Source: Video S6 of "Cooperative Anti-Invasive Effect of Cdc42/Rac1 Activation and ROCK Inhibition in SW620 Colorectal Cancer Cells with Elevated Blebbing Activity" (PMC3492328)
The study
The authors compare human colorectal cancer cell lines for invasion through Matrigel and for activity of the Rho GTPases RhoA, Rac1 and Cdc42 and of the kinase ROCK, which promotes actomyosin contractility. They then test drug treatments acting on these pathways.

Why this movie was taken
It is the treated half of a pair; Video S5 shows untreated cells of the same line. SW620 is a line established from a metastatic site of colorectal adenocarcinoma. The cells received PDGF (40 ng/ml PDGF-BB, used to activate Cdc42 and Rac1) together with Y27632 (10 µM, a ROCK inhibitor), and were filmed after 24 hours of treatment. Single panel, differential interference contrast (DIC), grey scale, no fluorescent marker, at 37°C. The caption says one picture every 3 s for 20 min, but the file has 101 frames, so the real time per frame is uncertain. No clock or scale bar is visible in the first and last frames.

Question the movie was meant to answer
After the combined treatment, what shape do the cells have, and what do their edges and surfaces do over time?

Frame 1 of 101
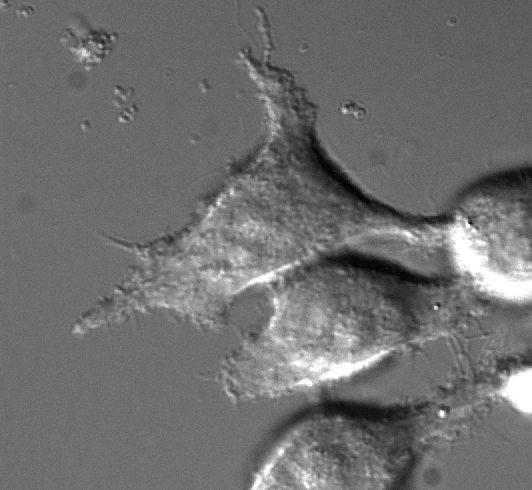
These are SW620 colon cancer cells, whose shape depends on a balance within the actin cortex. In many cell types, Rac1 drives branched actin that pushes out broad lamellipodia and ruffles, and Cdc42 favours bundled actin in filopodia. RhoA acts through ROCK to keep myosin II active, which tenses the cortex, rounds the cell, powers blebbing and retracts trailing ends. PDGF should push the first arm and Y27632 should weaken the second, so the movie asks what edges and surfaces do when protrusion is favoured over contraction.

After 24 hours, the cells look more protrusive than contractile. The largest cell is spread and multipolar, drawn into tapering arms between concave sides, with short spikes, probably filopodia or retraction fibres, fringing its arms and margin. Its surface is finely granular, perhaps from small ruffles or microspikes, and I see no clear round blebs. Thin processes span the gap between neighbours, where flattened, ragged lamellae meet. The response is uneven: other cells keep thick, domed bodies, seen as steep DIC shading at their edges.

Long arms would fit poor retraction under ROCK inhibition, but one frame cannot show whether they are growing, stable or stuck, nor separate PDGF's effect from the inhibitor's.

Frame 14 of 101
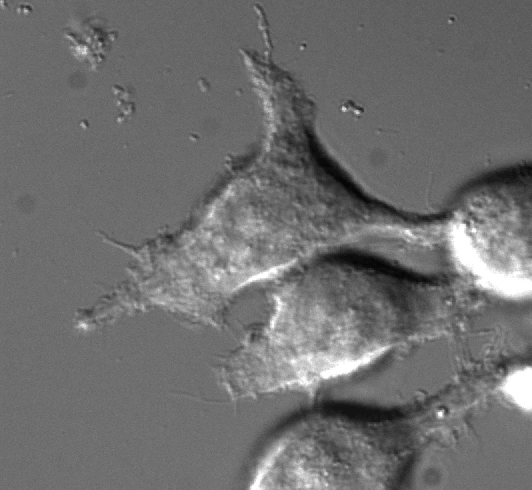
The cells keep remodelling their thin edges while their overall shape holds. All the main arms of the large cell stay extended, with no clear net growth or retraction, so over this short interval they behave as stable, probably anchored extensions. That fits weak ROCK-driven retraction but does not prove it.

The fine protrusions turn over much faster. Spikes along the large cell's margin rearrange, its upper tip narrows to a point, and very long, hair-thin filaments appear beside its flank and later beyond the neighbouring cell's free end. These are probably filopodia extending or sweeping through focus. That neighbour also raises a small, dense fold at the edge facing the gap, probably a ruffle. The processes bridging to the cell below shift and lose definition but persist as a link.

Rounded blebs are still absent. The surface granularity changes too, but a slight focus shift makes that weaker evidence for membrane movement.

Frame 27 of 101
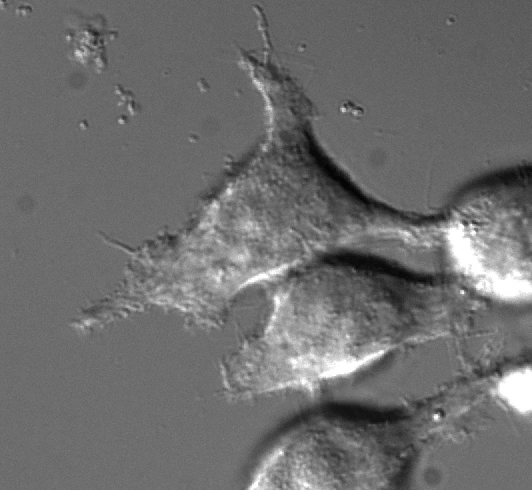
The cells keep rebuilding their edges on a scaffold of arms that stays put. The large cell holds its arms and concave sides, while the tip of its upper arm changes from a single point to a frayed cluster of fine spikes and one flank of that arm pushes out a thin, serrated flap. Its lower arm loses the compact knob at its end and becomes more ragged. Local actin assembly, perhaps through Rac1 and Cdc42, could drive this without moving the cell body.

Fine processes differ in lifetime. The hair beside the large cell's flank persists, looks longer and changes curvature, favouring a flexible filopodium, whereas the filament beyond the neighbour's free end largely disappears, by retraction or leaving focus. The neighbour's dense fold also fades, as expected of a transient ruffle, leaving a flatter edge.

So some retraction probably still occurs at small scale under ROCK inhibition. The bridges to the cell below persist, and no blebs appear.

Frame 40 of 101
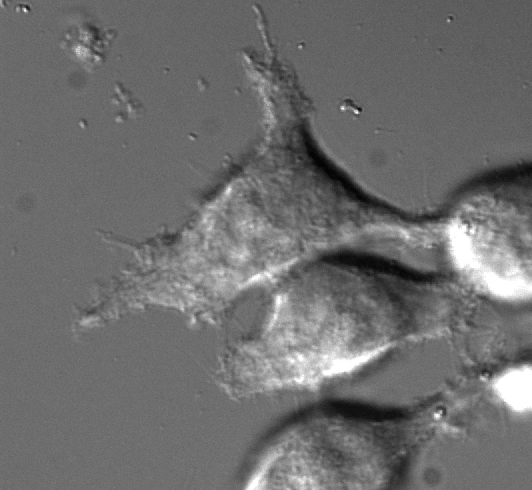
The cells go on recycling their fine protrusions while their bodies and main arms keep their positions. On the large cell, the serrated flap on the upper arm first raises taller spikes, then draws them back to a jagged flank that has neither gained nor lost width overall, while the frayed tip gathers into a blunter end. The lower arm keeps its length but its margin roughens with short projections. Protrusion and withdrawal thus occur side by side on one cell, as expected if actin assembles and disassembles locally. Such small withdrawals may need little ROCK-driven contraction, which could explain why they continue while the arms stay out.

The neighbour's blunt free edge breaks into fine spikes, and a small projection beneath it disappears. The hair beside the large cell's flank fades and looks shorter, so it is less lasting than it seemed, although focus may contribute. Bridges to the cell below rearrange into a looser web without breaking contact.

The process of the cell below has carried one tiny refractile sphere from the start. A second appears within a few frames nearer the bright rounded body at the process's end. Both are probably vesicles or settled particles, since neither swells and retracts like a bleb.

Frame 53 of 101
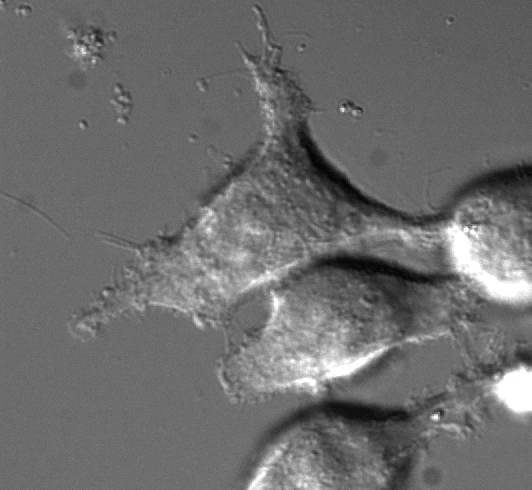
The cells continue to renew their fine protrusions without moving their bodies or main arms. The large cell's upper arm splits its blunt end into separate, diverging spikes, and its lower arm rounds its ragged tip into a small rimmed pad with little change in length. Actin is probably being reorganised locally, between bundled spikes and a sheet-like or ruffled edge.

The large cell also raises two small rounded bulges, one on the lower arm's upper edge and a bright bead on its underside. Each is only about a twentieth of the cell's length. They could be small blebs, but the bead lengthens along the margin late in the interval, which fits a curling ruffle better.

Several hair-thin filaments come into view late: one reaches sideways from the upper arm, and a much longer one lies beyond the spikes on the lower flank, pointing toward them across a gap. These could be very long filopodia or retraction fibres, but the focal plane shifts at the same time, so I cannot claim that they have just grown. The same shift resolves the granular surfaces into short ridges and dots, which favours small ruffles or microspikes.

The neighbour's free end loses many of its spikes and gains a smoother, slightly raised rim, while the process of the cell below becomes more fringed. Contacts between them persist.

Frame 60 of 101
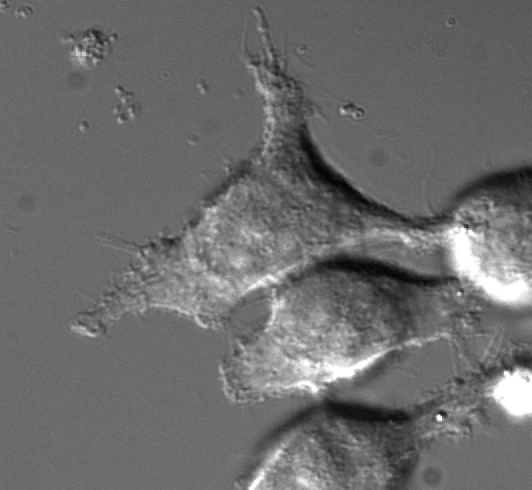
The cells keep their bodies and main arms in place while their thinnest extensions reorganise. The long filament beyond the large cell's lower flank first closes the earlier gap and lines up with the flank spikes, suggesting that it is a very long filopodium or retraction fibre of this cell, although its far end lies outside the view. It then largely disappears within about one frame, while the short spikes remain. That is more abrupt than gradual shortening, so it probably swung out of focus or was released, although fast retraction is possible.

At the contact between the neighbour and the cell below, the loose web resolves into several straight, diverging strands. These could be filopodia, or retraction fibres drawn taut as thin membrane withdraws between them; either way, the link persists. The lower arm condenses its rimmed pad into a compact knob, and the upper arm replaces its diverging spikes with finer, more parallel ones.

The two small bulges on the large cell do not behave like simple blebs: the one on the lower arm merges into the jagged edge, and the bead on the underside draws out into a short curved fold. All these changes fit local actin reorganisation.

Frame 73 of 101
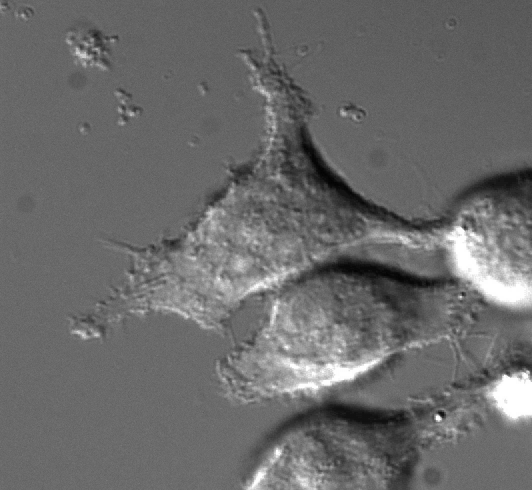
The cells keep remodelling the fine links between them while their bodies and main arms hold position. Between the neighbour and the cell below, a strand first runs nearly straight across the gap, as expected if it is anchored at both ends and under tension. It then bends and meets an adjacent strand, starting from the neighbour's side, giving a Y-like junction. The two have probably adhered side by side, or one has slackened, though strands crossing at different heights could look similar. Either way the contact survives, and some tension may remain despite the ROCK inhibitor.

The large cell's lower arm briefly opens its knob into a rounded, thin-rimmed pad, then gathers it back into a ragged clump without retracting, a cycle that fits a small ruffle or lamella. Parallel ridges become clearer behind it, perhaps microspikes lying on the surface. The upper arm thickens one side spike into a second prong, and a serrated flap on its flank spreads, then narrows.

The spread cells show no blebs. The bright rounded body at the end of the lower cell's process, however, takes on a lumpier outline with small bumps. Its surface is too bright to tell granules or ruffles from tiny blebs, and focus may contribute.

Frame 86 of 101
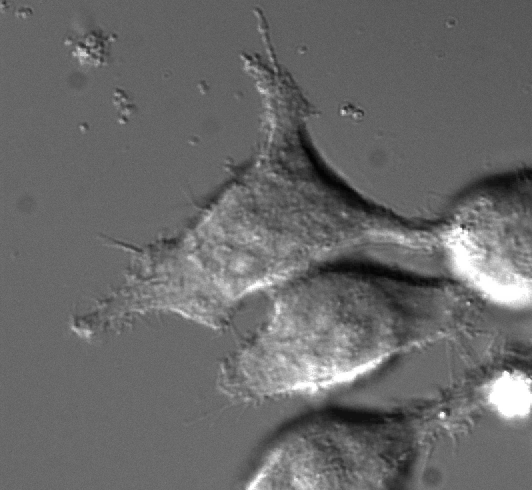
The cells keep their bodies and main arms in place while adhesion and tension compete along the strands linking the neighbour to the cell below. The Y-like junction first moves further along the adjacent strand, then opens within about one frame, and two separate, diverging strands persist to the end. Gradual joining followed by sudden parting is what two sticky strands would do if a pull overcame their adhesion, as axons zip and unzip in culture (PMC5478281). Residual myosin activity, small edge movements or elastic recoil could supply that pull despite Y27632; a fresh strand coming into focus is a less likely alternative.

Beside the large cell's upper arm, a hair-thin filament changes angle, appears longer, then disappears within a few frames, as a sweeping filopodium might by retracting or leaving focus. Another long fibre becomes visible beyond the neighbour's free end. The lower arm briefly curls its tip into a hook, then regathers it.

Late on, surface ridges soften while edge spikes sharpen, especially around the lower cell's process. This probably reflects focus moving toward the substrate, so I would not count those spikes as new growth. The spread cells still show no round blebs, while the bright rounded body keeps its bumps.

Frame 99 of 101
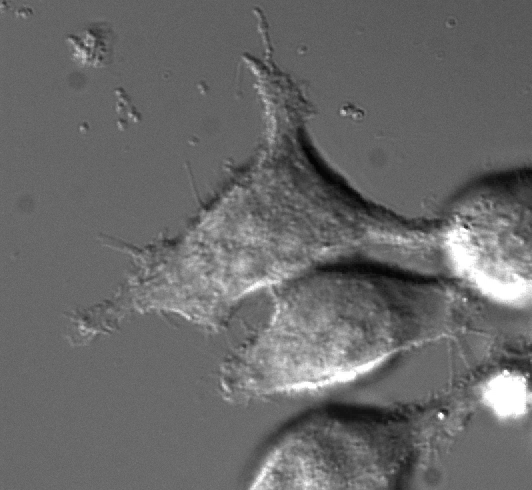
The large cell and its neighbour end the movie still rebuilding their fine edges on bodies and main arms that hold their positions. The two strands to the lower cell draw their upper ends together again and meet at one corner of the neighbour's margin. Their roots have probably slid together, with tension focused on a shared anchor and pulling the margin to a point.

One body does move: the bright rounded body on the lower cell's process has crept along it toward the gap, by more than half its own visible width since early in the movie. It may be a small rounded cell or the steep flank of a thicker one, so what drives it is uncertain, but not everything here is stationary.

The large cell's lower arm opens its compact knob into a looser, branched fringe, and its upper arm gathers one frayed prong into a taper. A flank hair blurs, then stands out long and straight from its earlier root, probably a flexible filopodium swinging into focus or extending. The neighbour loses its long fibre and raises small folds at its free end, probably ruffles.

Surface ridges sharpen as the lower cell's fringe softens, so focus probably moved upward. Stable arms, active edges and no large blebs fit protrusion under weakened contractility: untreated cells of this line, filmed the same way, stay round and carry large, changing blebs.

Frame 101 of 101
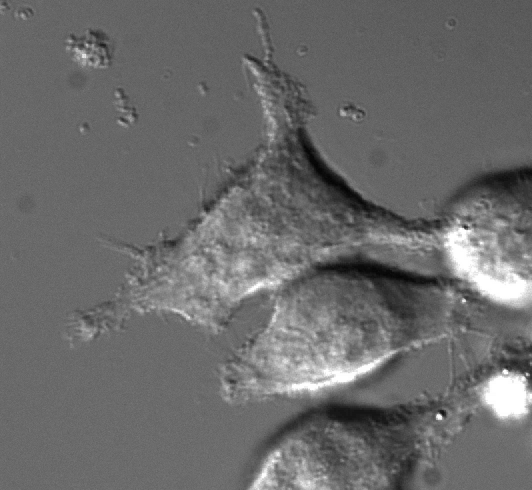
The cells change only at their finest protrusions in these last two steps, while bodies and main arms stay put. The large cell's flank hair tilts from a long slant to nearly upright while its root stays in place, then looks shorter and fainter. That favours a filopodium pivoting at its base, so its earlier prominence need not have meant growth. The filament beside the upper arm ends up lying close against the arm, and the lower arm gathers its loose fringe into a brush-like tuft without losing length.

Both strands to the lower cell still run from the shared corner of the neighbour's margin. One stays straight, while the other bends and fades, probably because it slackens, though the surface ridges soften too, so focus may contribute. Tension may therefore be unevenly shared between strands. Still no blebs appear.

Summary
Cell shape here reflects a balance: Rac1- and Cdc42-driven actin assembly pushes edges out, while ROCK-driven myosin II tenses the cortex and pulls trailing ends in. After 24 hours of PDGF plus Y27632, these SW620 cells kept two timescales apart. The large cell and its neighbour held their bodies and main arms from frame 1 to 101, which is about 5 min at 3 s per frame, or 20 min if frames are 12 s apart. Only a bright rounded body on the lower cell's process crept, by more than half its visible width.

Fine edges changed throughout. The large cell's upper arm frayed and spread a serrated flap by frame 27, raised and shortened its spikes by 40, and regrouped its tip by 60. Its lower arm formed a rimmed pad around 53, a knob by 60 and a brush-like tuft by 101. The neighbour raised and lost folds, probably ruffles. Strands joining it to the cell below zipped together from about 70 to 75, parted within a frame at 76, and drew their roots together again by 99. Local actin turnover probably drove most of this, although focus shifts mimicked some changes.

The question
The large cell is spread and multipolar, with tapering arms and concave sides, while others keep thick, domed bodies (frames 1 and 101). Edges continually exchange spikes, flaps and small folds without net advance or retraction of the arms (frames 27, 60, 86 and 101). Surfaces are granular to ridged, probably with small ruffles or microspikes. I saw no large blebs; two small bulges on the large cell flattened or became a fold (frames 45 to 60), and bumps on the bright rounded body cannot be resolved.

The controls make a treatment effect likely. Untreated cells (Video S5) are round and covered in large, changing blebs. In Video S7, cells that bleb before treatment lose their blebs while still round, and many then spread and send out arms. Neither shows which drug acts, but in other work Y27632 alone sharply reduced blebbing in SW620 cells (PMC3283740) and made them more elongated (PMC7414216), so the inhibitor could account for much of it. Untreated SW620 cultures also contain some spindle-shaped cells (PMC3283740). Few cells are visible, and uncertain timing prevents rates.

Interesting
First, the strands zip slowly and part suddenly (frames 70 to 76). In cultured axons, such zippering reflects adhesion competing with tension (PMC5478281), so some tension probably persists despite ROCK inhibition, perhaps through other myosin kinases or passive elasticity. The movement is clear, its cause uncertain. Cutting strands with a laser and measuring recoil, with and without blebbistatin, would test it.

Second, the long finger on the upper arm keeps its tip place throughout, although its base kinks around frames 44 to 57, while the prong beside it is repeatedly remodelled. It may be a retraction fibre or a microtubule-supported process rather than a dynamic filopodium. I am confident of its persistence, not its identity. Live actin, tubulin and membrane labels would distinguish these.

Third, the lower arm's tip reorganises repeatedly without advancing. Its adhesions may not mature enough to convert protrusion into movement, or protrusion and withdrawal may simply balance. This is speculative. Imaging paxillin with actin, then washing out Y27632, would test whether adhesion or contraction limits advance.

